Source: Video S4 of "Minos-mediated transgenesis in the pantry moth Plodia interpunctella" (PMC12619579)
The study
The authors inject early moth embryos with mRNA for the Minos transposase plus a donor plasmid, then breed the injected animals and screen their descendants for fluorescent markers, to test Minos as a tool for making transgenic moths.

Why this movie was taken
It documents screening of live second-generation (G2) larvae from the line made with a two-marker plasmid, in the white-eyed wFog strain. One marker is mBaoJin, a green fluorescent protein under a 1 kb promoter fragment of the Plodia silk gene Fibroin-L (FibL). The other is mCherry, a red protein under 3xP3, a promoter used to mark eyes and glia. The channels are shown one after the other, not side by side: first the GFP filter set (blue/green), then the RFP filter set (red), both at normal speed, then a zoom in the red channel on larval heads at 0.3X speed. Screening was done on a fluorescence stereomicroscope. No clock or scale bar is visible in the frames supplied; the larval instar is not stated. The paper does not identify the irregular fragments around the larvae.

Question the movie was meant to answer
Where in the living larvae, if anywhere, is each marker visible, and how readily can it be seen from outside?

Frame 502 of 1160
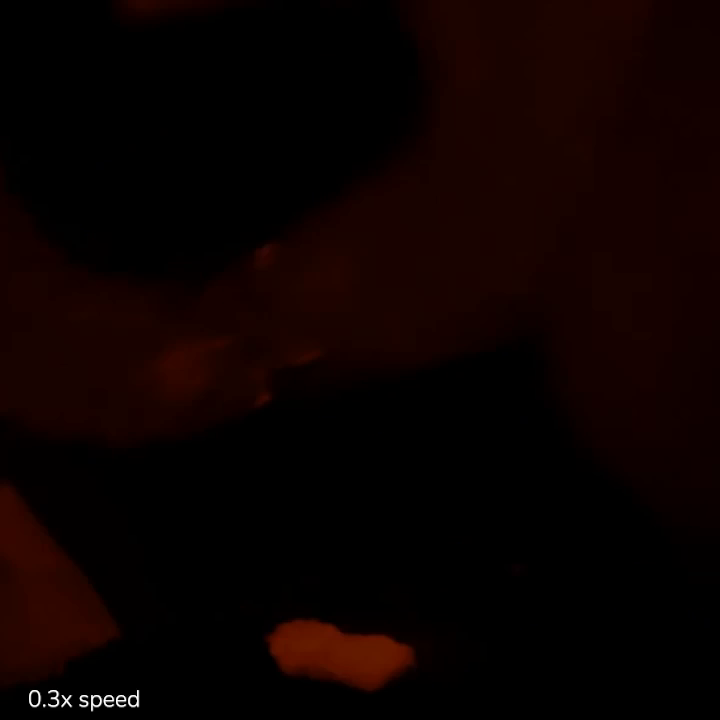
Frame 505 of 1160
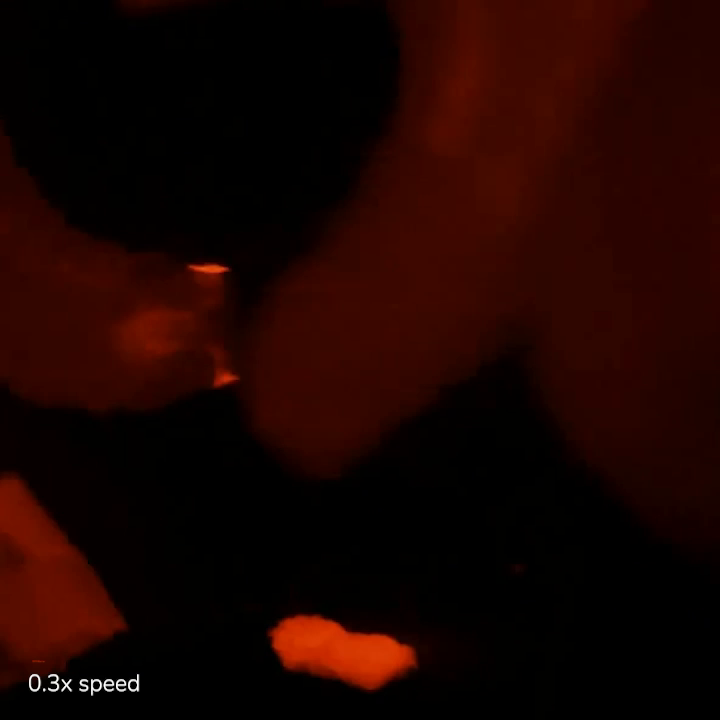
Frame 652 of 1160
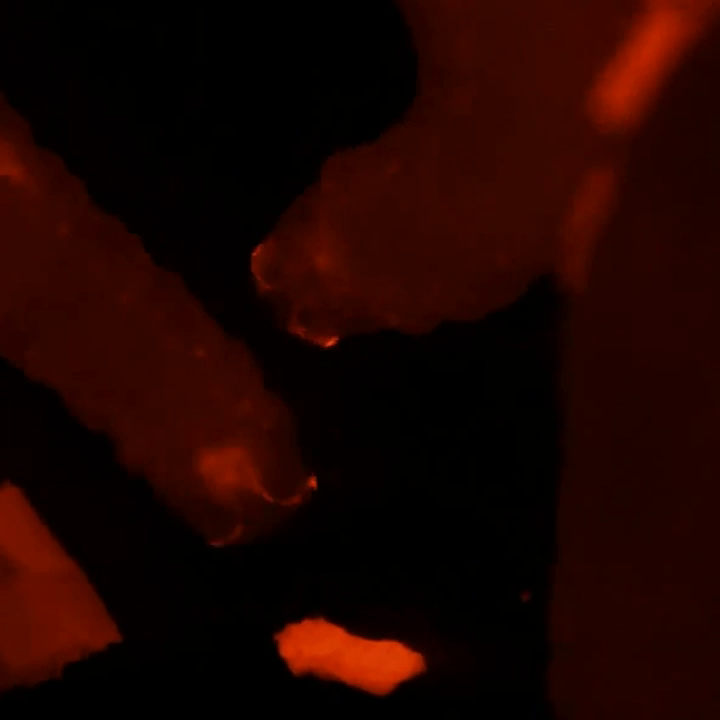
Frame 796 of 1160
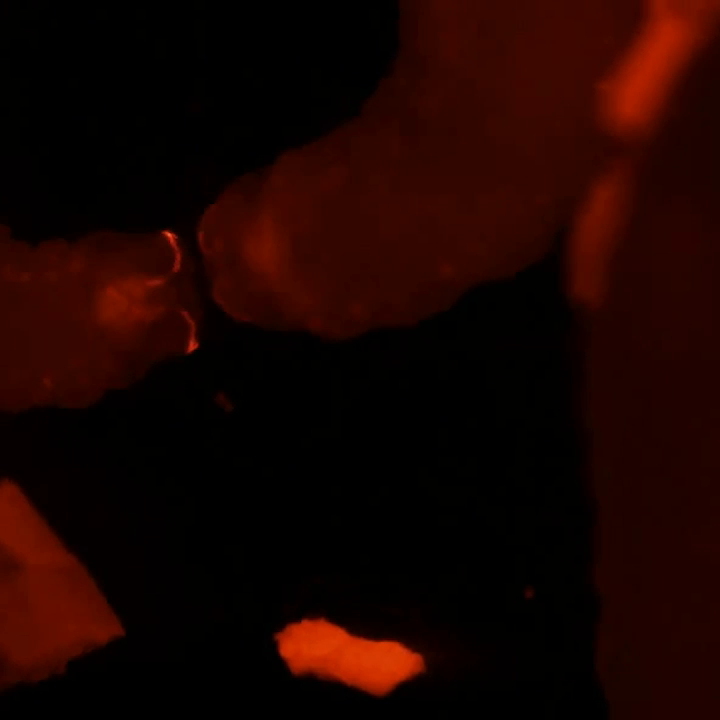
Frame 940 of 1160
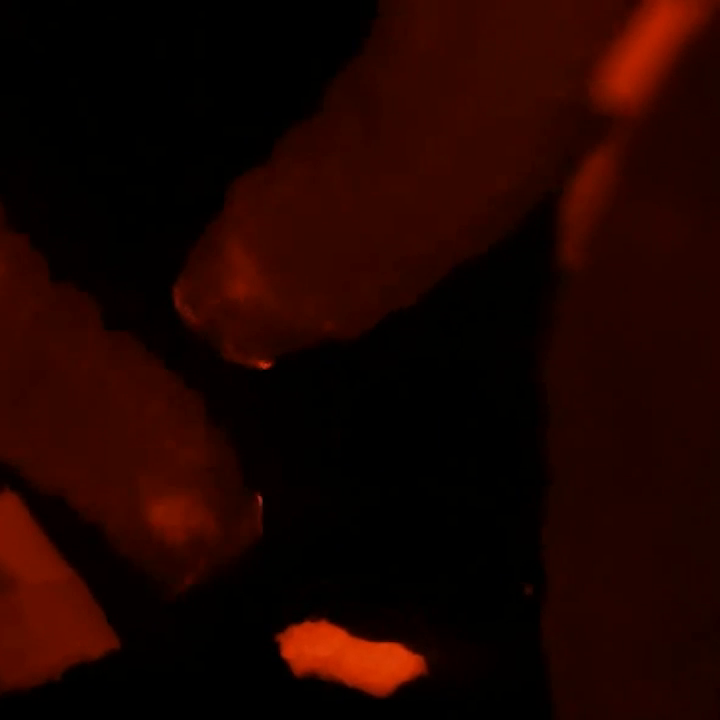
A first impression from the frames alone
Paired strands link lateral head marks to a central patch, probably the living larval visual pathway. Seen: bright lateral marks continue into thin strands that loop and converge on a central patch. The layout is bilateral, moves with the head and recurs in different animals. Established: 3xP3 responds to Pax6-type regulators, and stemmatal photoreceptors project to the brain. Inference: mCherry fills stemmata, their nerve or glia, and brain, so axon tracts could be followed in a moving caterpillar without dissection. The marks sit very far forward and the strands curve, so antennal sensory neurons and their nerves remain a serious alternative.

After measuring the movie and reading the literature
Glowing strand links caterpillar eyes to its brain
In live transgenic moth caterpillars a marker for eyes also lights up a thin curved strand from the simple eyes back to the brain, clearly in two of the four larvae examined; it is most likely the larval optic nerve, and the paper's own pictures already show it without naming it.

What is missing comes first. No test here identifies the cell type: there is no opsin, neuronal or glial marker, no bright-field overlay of these mCherry heads, and no non-transgenic sibling at the same zoom. The identity of the strand is therefore an inference from layout.

A caterpillar sees with a few simple eyes, the stemmata, on each side of its head. The first reader saw lateral bright marks joined by curved strands to a central patch and proposed the visual pathway, with antennal nerves as an alternative.

The strands are real. In this movie paired marks with curved strands occur in two larvae, but a clear link to the patch is seen in one; in the other the last stretch is faint. In the clear larva the link shows in about 10 of 17 evenly spaced views, depending on head angle. Four of six traces are well above random paths, one marginally and one not; both weak ones are far-side strands that fade before the patch. Frame 1019, a chosen example, shows no link.

The best evidence on identity is Video S1, one hatchling carrying 3xP3::EGFP without the silk promoter. Nine of ten traces from the large lateral body to the front of the brain are continuous; one fails. Smaller spots lie further forward, where antennae and mouthparts should be (inference). Five of six traces from those spots break before joining the strand, but one does not, so an antennal contribution is reduced, not excluded. Fig. 1E shows the same layout with the lateral bodies marked as ocelli. In Video S3, a fifth instar, the link is at most a faint one-sided band in 3 of 24 frames. A bright head rim exists in Video S2, but cannot explain internal strands in two fluorophores.

Across the three 3xP3 movies, the link is clear in two of four assessable larvae (S4 left, S1), faint in one (S4 right) and not established in one (S3). The most probable reading, about 0.85, is the stemmatal nerve, known in a beetle larva. Axon versus glia stays open.

Little is new. The strands are visible in the paper's Figs 1E, 2D and S1C, labelled as ocelli and glia. The nearest paper opened, PMC9816379, reports stemmata and putative glia with the same promoter and strain. What is left is the name of the nerve and the fact that it can be followed in a moving larva. Fig. 3 and Fig. S2 do not bear on it. Staining for opsin and Repo with a bright-field overlay would settle it.

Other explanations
(1) Antennal nerve, or a mixed optic/antennal bundle, about 0.10. For: marks sit far forward; one of 6 spot-to-brain traces in Video S1 is continuous; the mCherry heads cannot separate the two. Against: 9 of 10 eye-body traces continuous, 5 of 6 forward-spot traces broken; Fig. 1E.
(2) Cuticle rim or autofluorescence, about 0.04. For: Video S2 has a bright rim round the head front; frames 1019 and 1085 could be partly this. Against: strands inside the head, flanked by darker tissue, in two fluorophores; uninjected larva without them (low magnification only).
(3) FibL cross-activation, about 0.01: the pattern is present in the 3xP3::EGFP plasmid, which has no FibL promoter.
(4) Within the nerve, axons versus glia: undecided. Brightness falls from eye to brain in the main movie but rises toward the brain in several Video S1 traces, and depth affects both.

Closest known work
Nearest: PMC9816379 (opened, keyword passages; its figures not viewable here): 3xP3::EGFP/EYFP in the same wFog Plodia strain, first-instar stemmata, putative glia and CNS ganglia. Same marker pattern; its passages do not name an optic nerve. Left as new: only the naming and tracing of the eye-to-brain strand in moving larvae.
PMC12619579 (source, opened): shows the strand, labelled ocelli and glia.
PMC3607853 (opened, passages): whirligig beetle larva, six stemmata joined to the brain by a fused stemmatal nerve; same anatomy, different order, dissected.
PMC4501736 (opened, passages): Bicyclus 3xP3-EGFP, bright larval eyes; no tract in the passages.
PMC6547022 (opened, passage): larval optic centre as optic-lobe anlage; no tracing found.
PMC6394516 (abstract only): firefly stemmata and optic nerve.
Older silkworm 3xP3 work (Thomas 2002) was not read, so prior naming of this nerve cannot be excluded.

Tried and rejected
Frame 1019 as evidence (no link). Video S3 as a full repeat (3 of 24 frames faint, one-sided). Axons over glia from brightness along the strand (depth-confounded, and the two movies trend oppositely). Frames as independent samples (slow-motion duplicates, one larva). GFP-filter heads as a strict negative control (almost black, often out of focus). 'No strand arises from the forward spots' as an absolute statement (1 of 6 traces contradicts it).

